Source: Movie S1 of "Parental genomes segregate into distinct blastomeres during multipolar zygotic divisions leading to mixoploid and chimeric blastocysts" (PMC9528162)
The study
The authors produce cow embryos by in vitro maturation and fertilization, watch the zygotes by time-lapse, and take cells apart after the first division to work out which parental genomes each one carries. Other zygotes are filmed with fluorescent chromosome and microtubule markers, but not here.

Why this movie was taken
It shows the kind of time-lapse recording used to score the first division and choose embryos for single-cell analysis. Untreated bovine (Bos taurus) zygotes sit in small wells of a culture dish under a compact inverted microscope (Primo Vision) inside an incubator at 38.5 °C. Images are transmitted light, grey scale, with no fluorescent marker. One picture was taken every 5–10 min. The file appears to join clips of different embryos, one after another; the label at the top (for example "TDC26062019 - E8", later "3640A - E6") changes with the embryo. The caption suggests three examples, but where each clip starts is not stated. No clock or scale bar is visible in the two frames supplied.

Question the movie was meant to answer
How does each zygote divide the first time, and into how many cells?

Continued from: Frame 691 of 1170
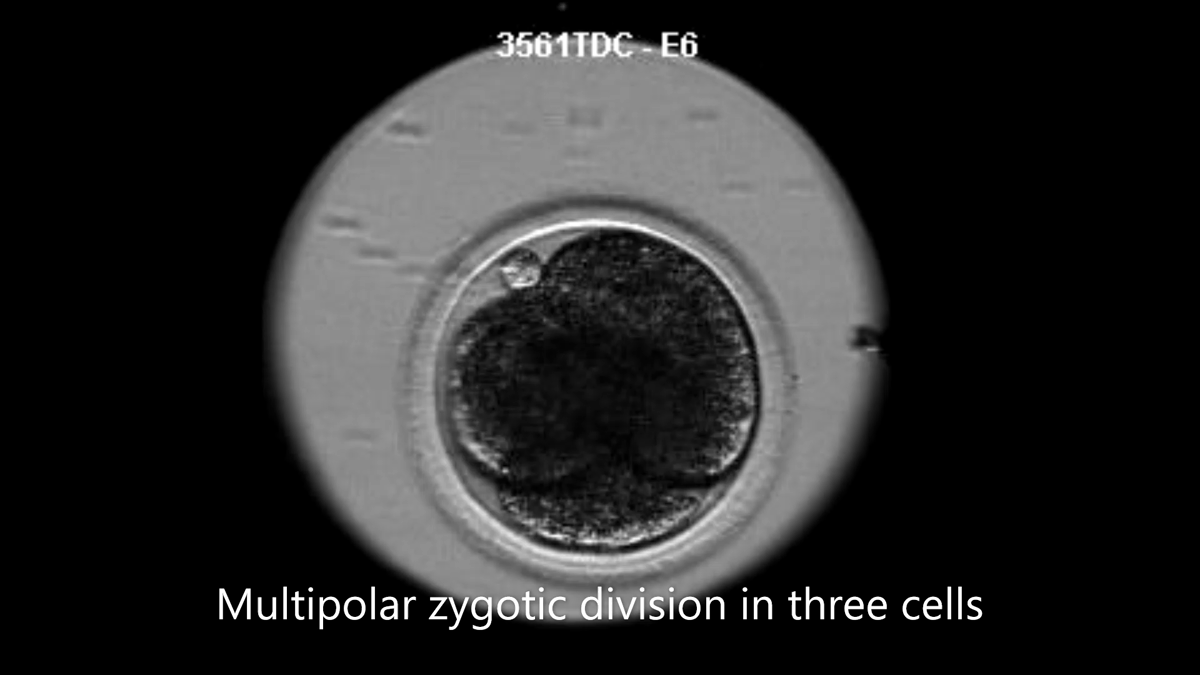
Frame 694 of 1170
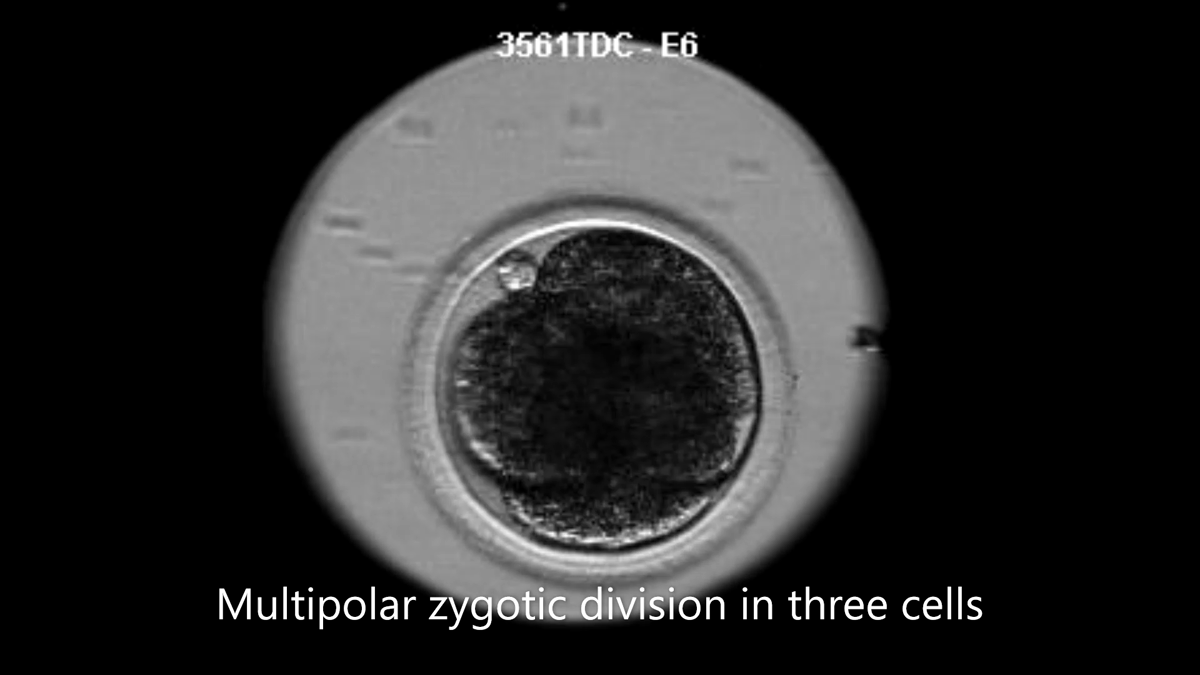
The three large lobes persist, with no fusion back into one cell and no fourth lobe, so the embryo seems to be settling just after its three-way cleavage. The lobe opposite the polar body loses the upward cusp that reached between its two neighbours, and its boundary becomes a flatter, almost continuous dark line. The outer clefts beside it become a little shallower as the cells press together. Relaxation of the furrow cortex, with neighbours flattening against one another inside the zona, would explain this; a slight tilt of the contact would look similar.

Beside the polar body, one lobe's shoulder becomes more sharply curved and its cleft slightly better defined, nudging the probable polar body along the gap. The furrow there may still be ingressing, or that cell may simply be rounding.

A small pale pocket opens along the edge of one lobe, probably organelle-poor cytoplasm. The dark centre still hides whether all three cells are fully separated, and which genomes each received.

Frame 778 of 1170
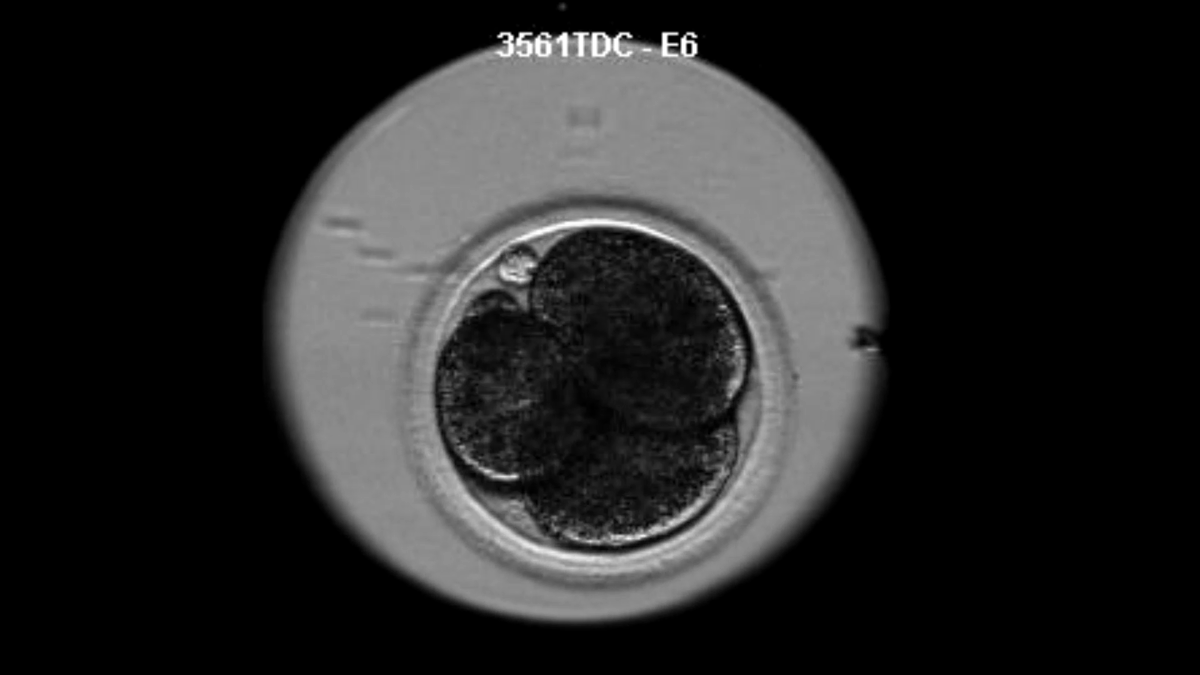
The embryo resolves into three clearly bounded blastomeres, which strengthens the reading of a direct three-way cleavage. Most of the change comes early: the cell beside the polar body rounds up and presses against the zona, its contact with the largest cell becomes traceable, and the outer clefts deepen. The flattening I read last time as furrow relaxation was therefore not the final settling. Furrow ingression was probably still finishing, with cortical tension rounding each daughter, although shifts between overlapping cells would also sharpen these borders.

Perivitelline pockets open between the cells, one holding granular material, possibly small fragments. The blastomeres look unequal, as might follow from an asymmetric tripolar spindle or from two unequal spindles, but depth hides their true volumes.

Later the arrangement is nearly stable, except that a small dome rises from the cell beside the polar body and widens over several exposures. It has a thin dark outline and a pale interior, so organelle-poor cytoplasm is probably pushing the cortex outward as a bleb; a fragment being shed, or part of a cell rotating into view, could look similar. It is too small to call a fourth blastomere. Parental genome content remains unseen.

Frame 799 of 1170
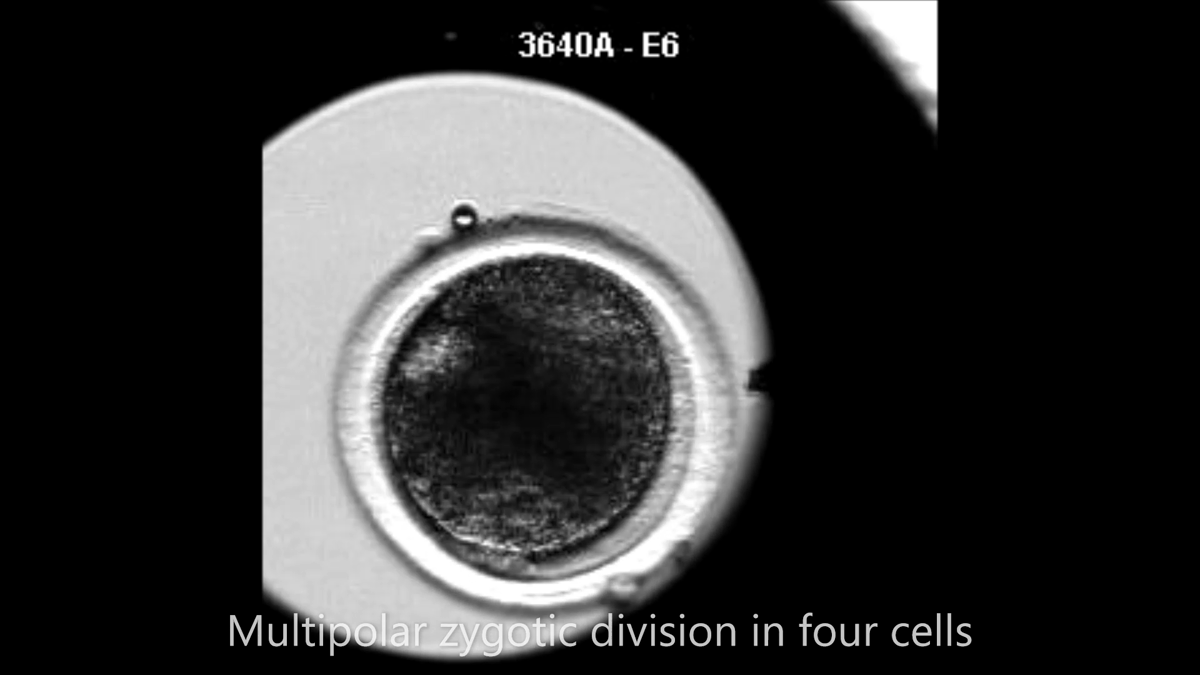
A third embryo now enters the record, so the return to one cell is a change of clip and the previous embryo's record ended at three blastomeres. This zygote is undivided: its cortex is smooth and almost circular, with no furrow. It lies against the zona on one side, leaving a crescent of perivitelline space on the other. Granular material at one end of that crescent may be a flattened polar body, but it is too indistinct to be sure.

The cytoplasm is already polarised, with a dark, lipid-rich core, paler granular periphery and one bright patch near the cortex. That patch is probably organelle-poor cytoplasm; a pronucleus cannot be excluded, but the patch has no clear round border. It already starts to dim over the first few exposures, while the core keeps its shape. The late shift moves the well and embryo together, so it is not cell movement.

The authors class this as a division into four cells. A four-poled spindle could produce that. So could two separate spindles, because cattle pronuclei sometimes enter mitosis far apart and each genome can build its own (PMC8563290). Nothing yet visible predicts either.

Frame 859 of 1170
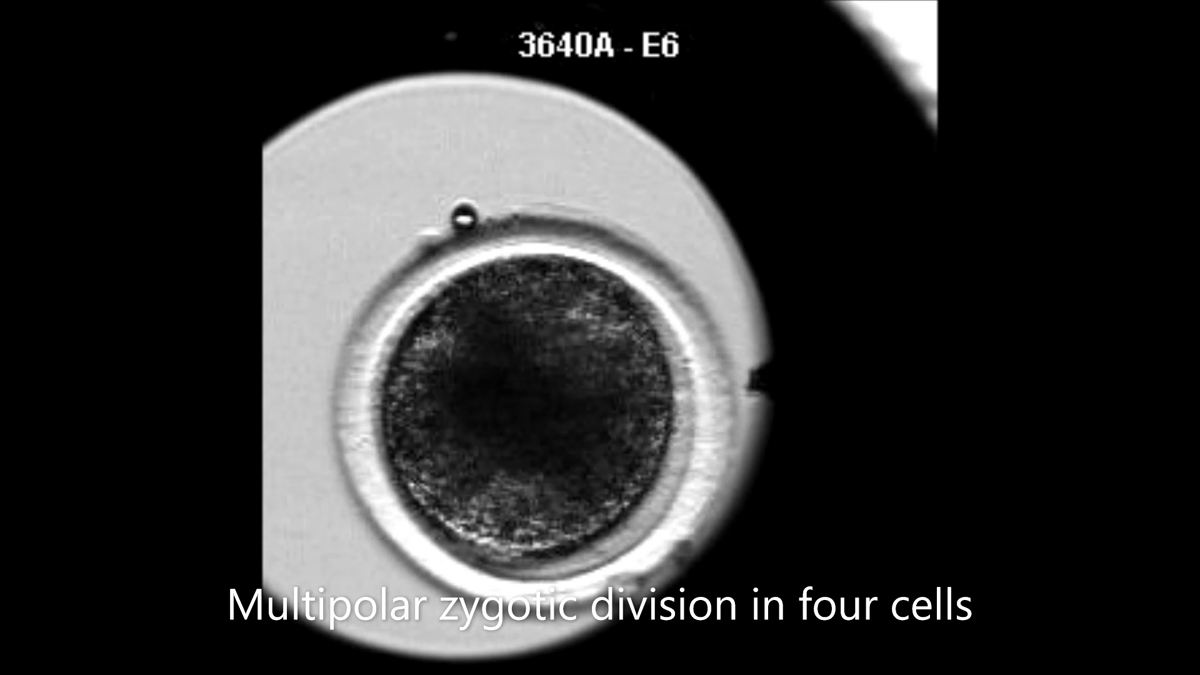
The zygote stays a single round cell while part of its cytoplasm slowly rearranges. Its cortex remains smooth and almost circular, without the flattening the three-cell embryo showed before cleavage, and the crescent of perivitelline space barely changes, so cortical tension is probably even.

Inside, the clear change is the bright patch near the cortex. It fades steadily over about eight exposures, from roughly two and a half times the cell's average brightness to little above it, as darker granular cytoplasm fills it, and only a smaller, weaker pale area returns there later. Microtubule transport or actin-driven flow is probably carrying lipid droplets and other organelles into that region, although a slow turn of the cell could contribute. The patch's fading favours transient organelle-poor cytoplasm; pronuclear movement or breakdown cannot be excluded. The lipid-rich core otherwise keeps its place. A pale tongue on the side where the crescent begins reaches a little further inward only in the last exposures, within the range of earlier flicker.

The possible polar-body material becomes less distinct. With no furrow and the spindle hidden, neither mitotic entry nor the coming four-way division can be read.

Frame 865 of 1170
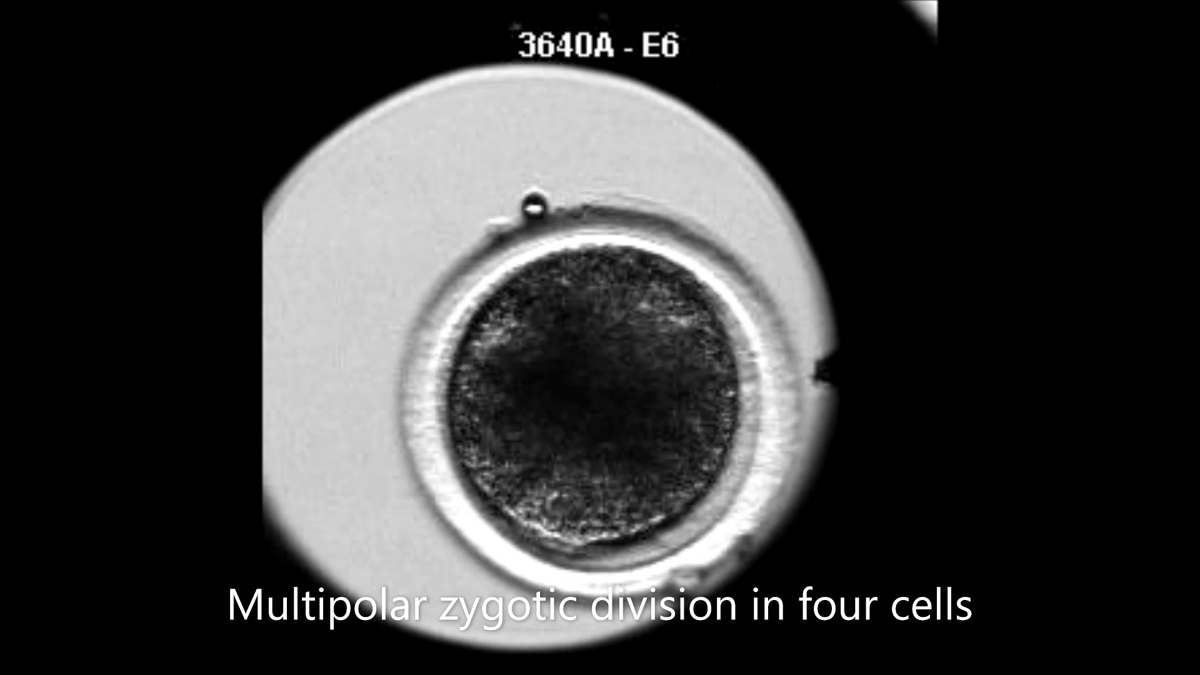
The zygote remains a single round cell, and its cytoplasm shifts only slightly. The pale granular tongue that had reached inward from the side where the crescent begins partly withdraws toward the cortex, and the dark, lipid-rich core spreads back over that ground. This suggests that the earlier inward extension was a reversible fluctuation, probably organelles jostled by actin flow or microtubule transport, rather than a steady step toward mitosis. A small focus change could also contribute, because the well and embryo shift together during the interval.

A faint rounded outline, roughly an eighth of the cell's width, appears within the remaining pale cytoplasm near the cortex. It could be a vacuole, a clear pocket among lipid droplets or, less securely, a pronucleus; it is too weak and too briefly seen to identify. The cortex stays smooth and the perivitelline crescent is essentially unchanged, so no furrow or sign of the four-way division has appeared.

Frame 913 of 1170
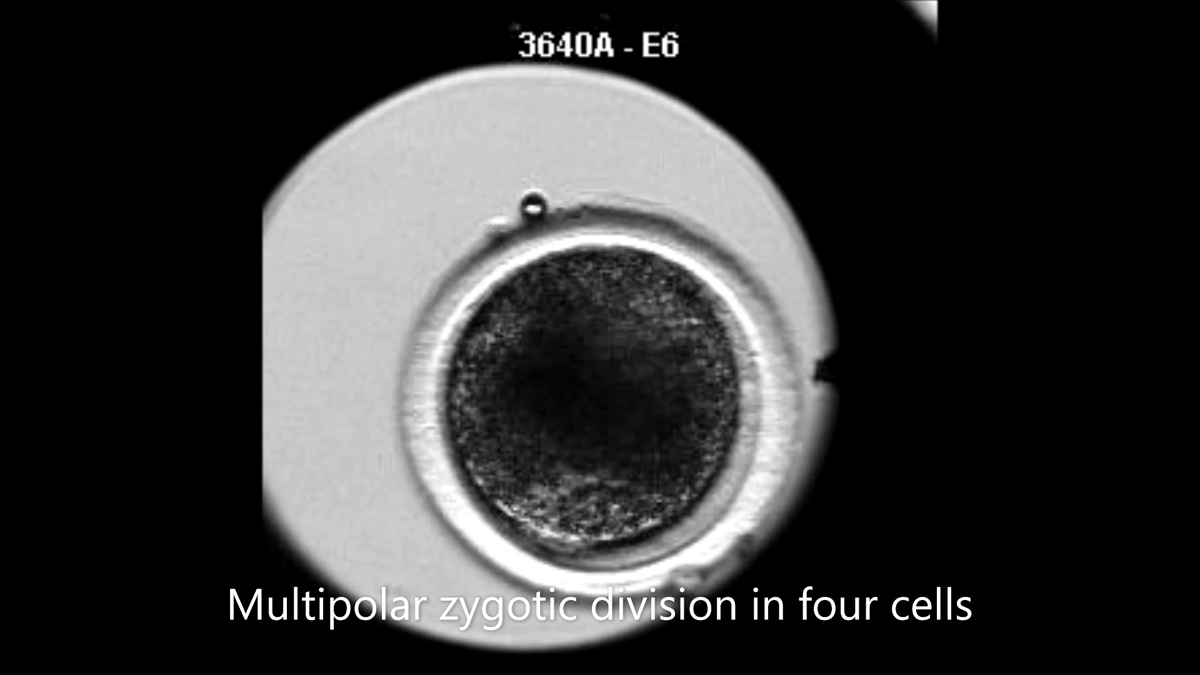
The zygote remains one round cell, and its interior is stable in outline while its small organelles keep moving. The fine granules are largely rearranged from one exposure to the next, yet the dark, lipid-rich core keeps almost the same size and position. The pale granular cytoplasm on the side where the perivitelline crescent begins becomes somewhat paler, but its border with the core does not advance inward; if anything it sits very slightly closer to the cortex. The remnant of the pale patch near the opposite cortex weakens.

Local jostling on top of a persistent radial order would explain this: lipid droplets held centrally, probably by microtubules and an actin mesh, with lighter cytoplasm beneath the cortex. A slow turn of the cell or a small focus change could also alter the brightness of these regions.

The faint rounded outline is lost early and does not return, which favours a transient clear pocket over a pronucleus, though lipid could simply have covered it.

The cortex stays smooth and the crescent unchanged, so cortical tension is probably still even. No furrow has begun, and any extra spindle poles or second spindle remain hidden.

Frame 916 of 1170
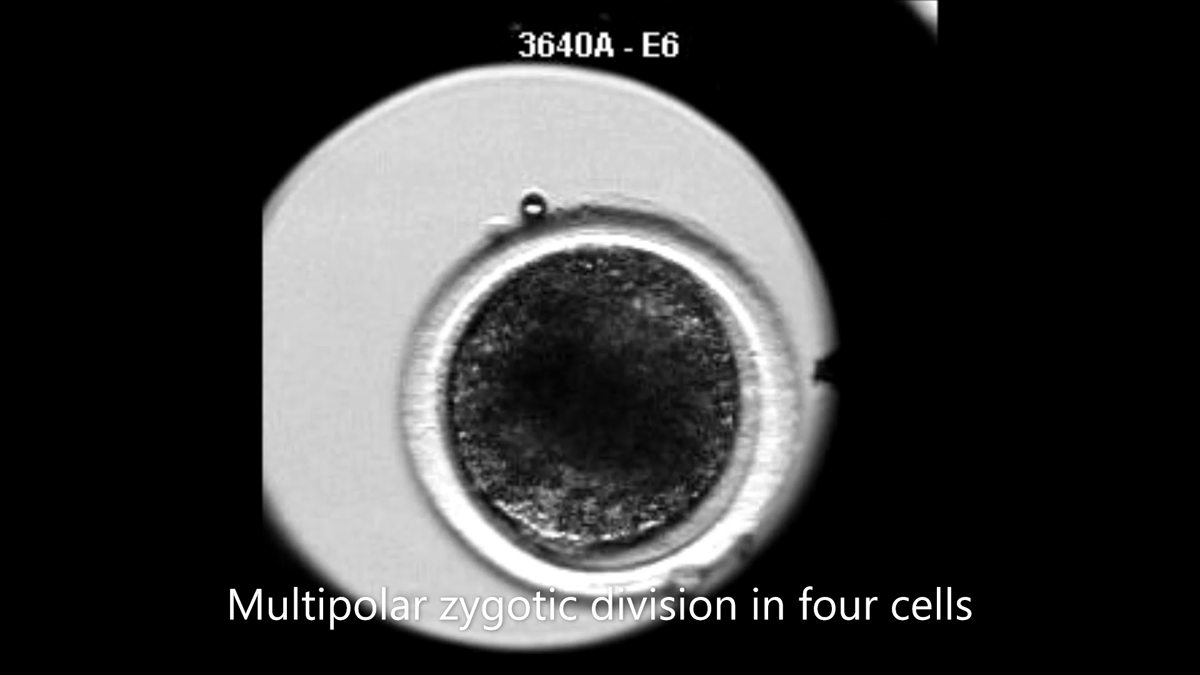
The zygote remains one round cell, and its interior does not rearrange any faster than before. These frames span a single step between exposures. Across it the broad pattern of lipid-rich core and paler periphery is almost unchanged, and the fine granules shift no more than they do between most other consecutive pictures.

The illumination steps up at the same moment, which makes the border between the core and the pale cytoplasm at the start of the crescent look softer and lifts a paler haze near the opposite cortex. These differences therefore cannot be read as lipid droplets being redistributed, or as a cytoskeletal change at mitotic entry.

The cortex stays smooth, with no furrow, so cytokinesis has not visibly begun. Lipid still hides any spindle and its number of poles.

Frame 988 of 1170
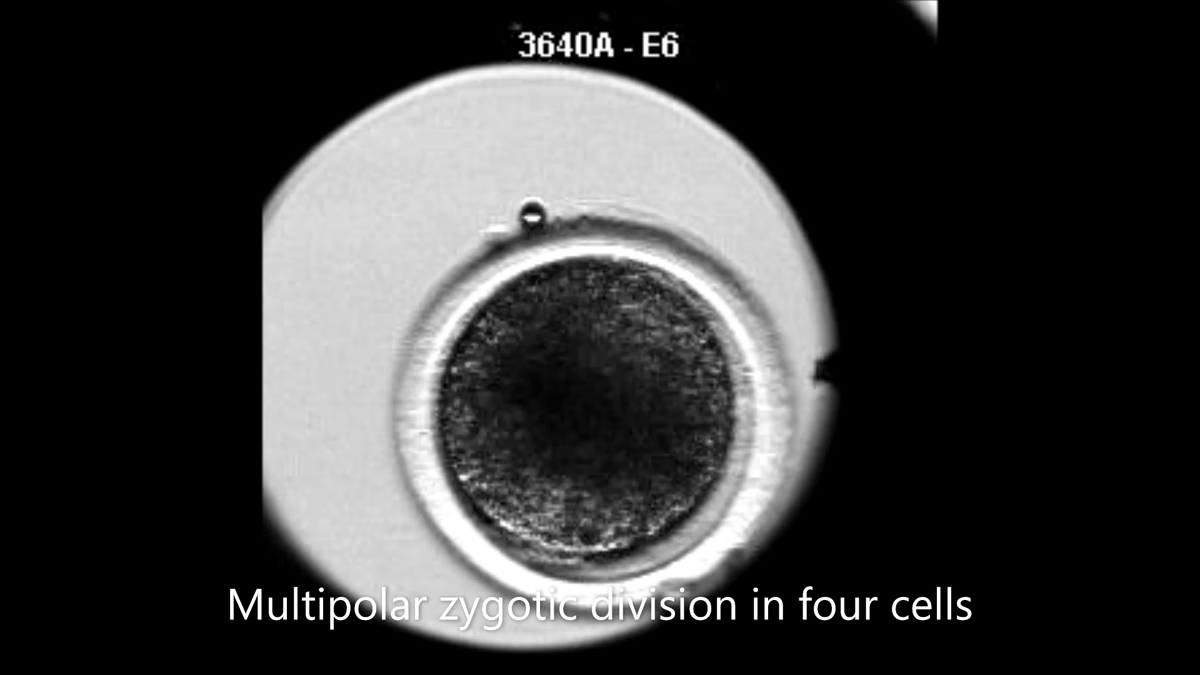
The zygote stays a single round cell, and its interior does not build toward anything visible. The dark, lipid-rich core keeps nearly the same area throughout, and its border with the pale, granular cytoplasm at the start of the perivitelline crescent shifts toward the cortex by only a few per cent of the cell's radius, becoming more or less ragged from one exposure to the next. A weak pale area near the opposite cortex also comes and goes. The lipid droplets are probably being jostled around a persistent core by actin flow and microtubule transport, with small focus and illumination changes adding to the flicker.

At the end the zona and cell shift together within the well, which is passive drift, not cell movement. The cortex stays smooth, with no flattened flank and no furrow, so cortical tension is probably still even. The hidden spindle leaves the cell-cycle stage uncertain, and nothing yet foreshadows four cells.

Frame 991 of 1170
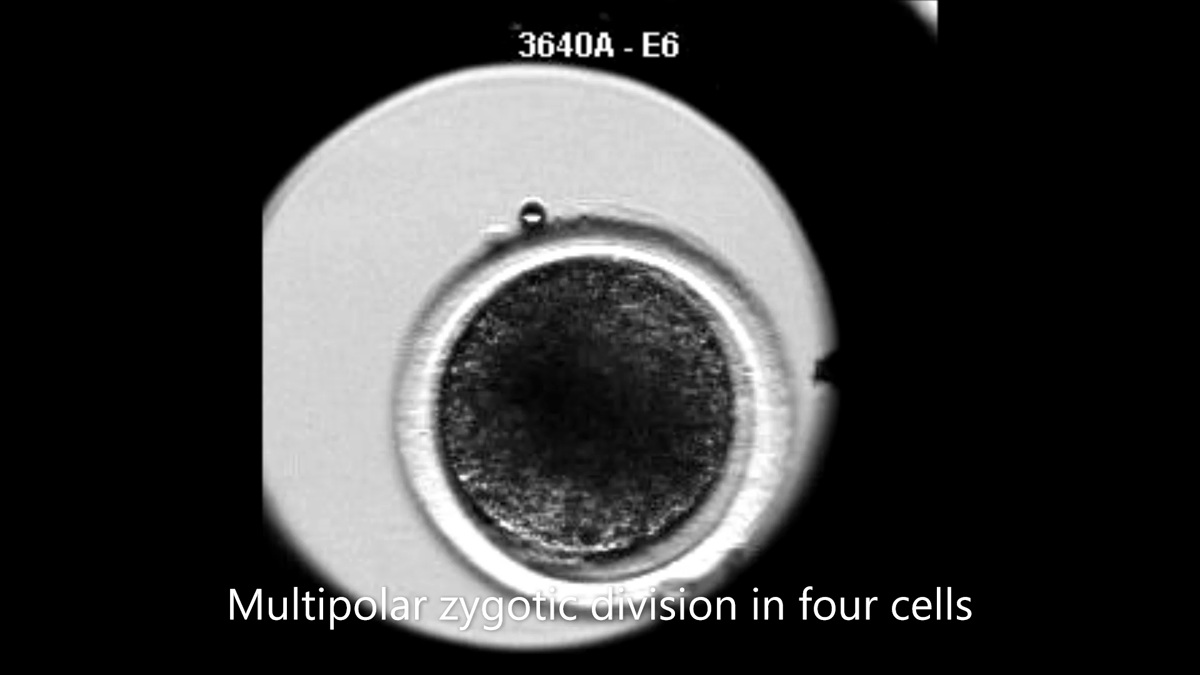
The zygote does not visibly change: it is still one round cell with a smooth cortex and no furrow, and its lipid-rich core, ragged pale border and perivitelline crescent all stay as they were. Even the fine cytoplasmic granules keep their places one for one. In this egg the granules are largely rearranged between successive pictures, so these frames show one exposure held still. The stillness therefore cannot be read as a pause in transport or a mitotic arrest.

The cell-cycle stage and any extra spindle poles or second spindle remain hidden by lipid, and the four-way cleavage has not visibly begun.

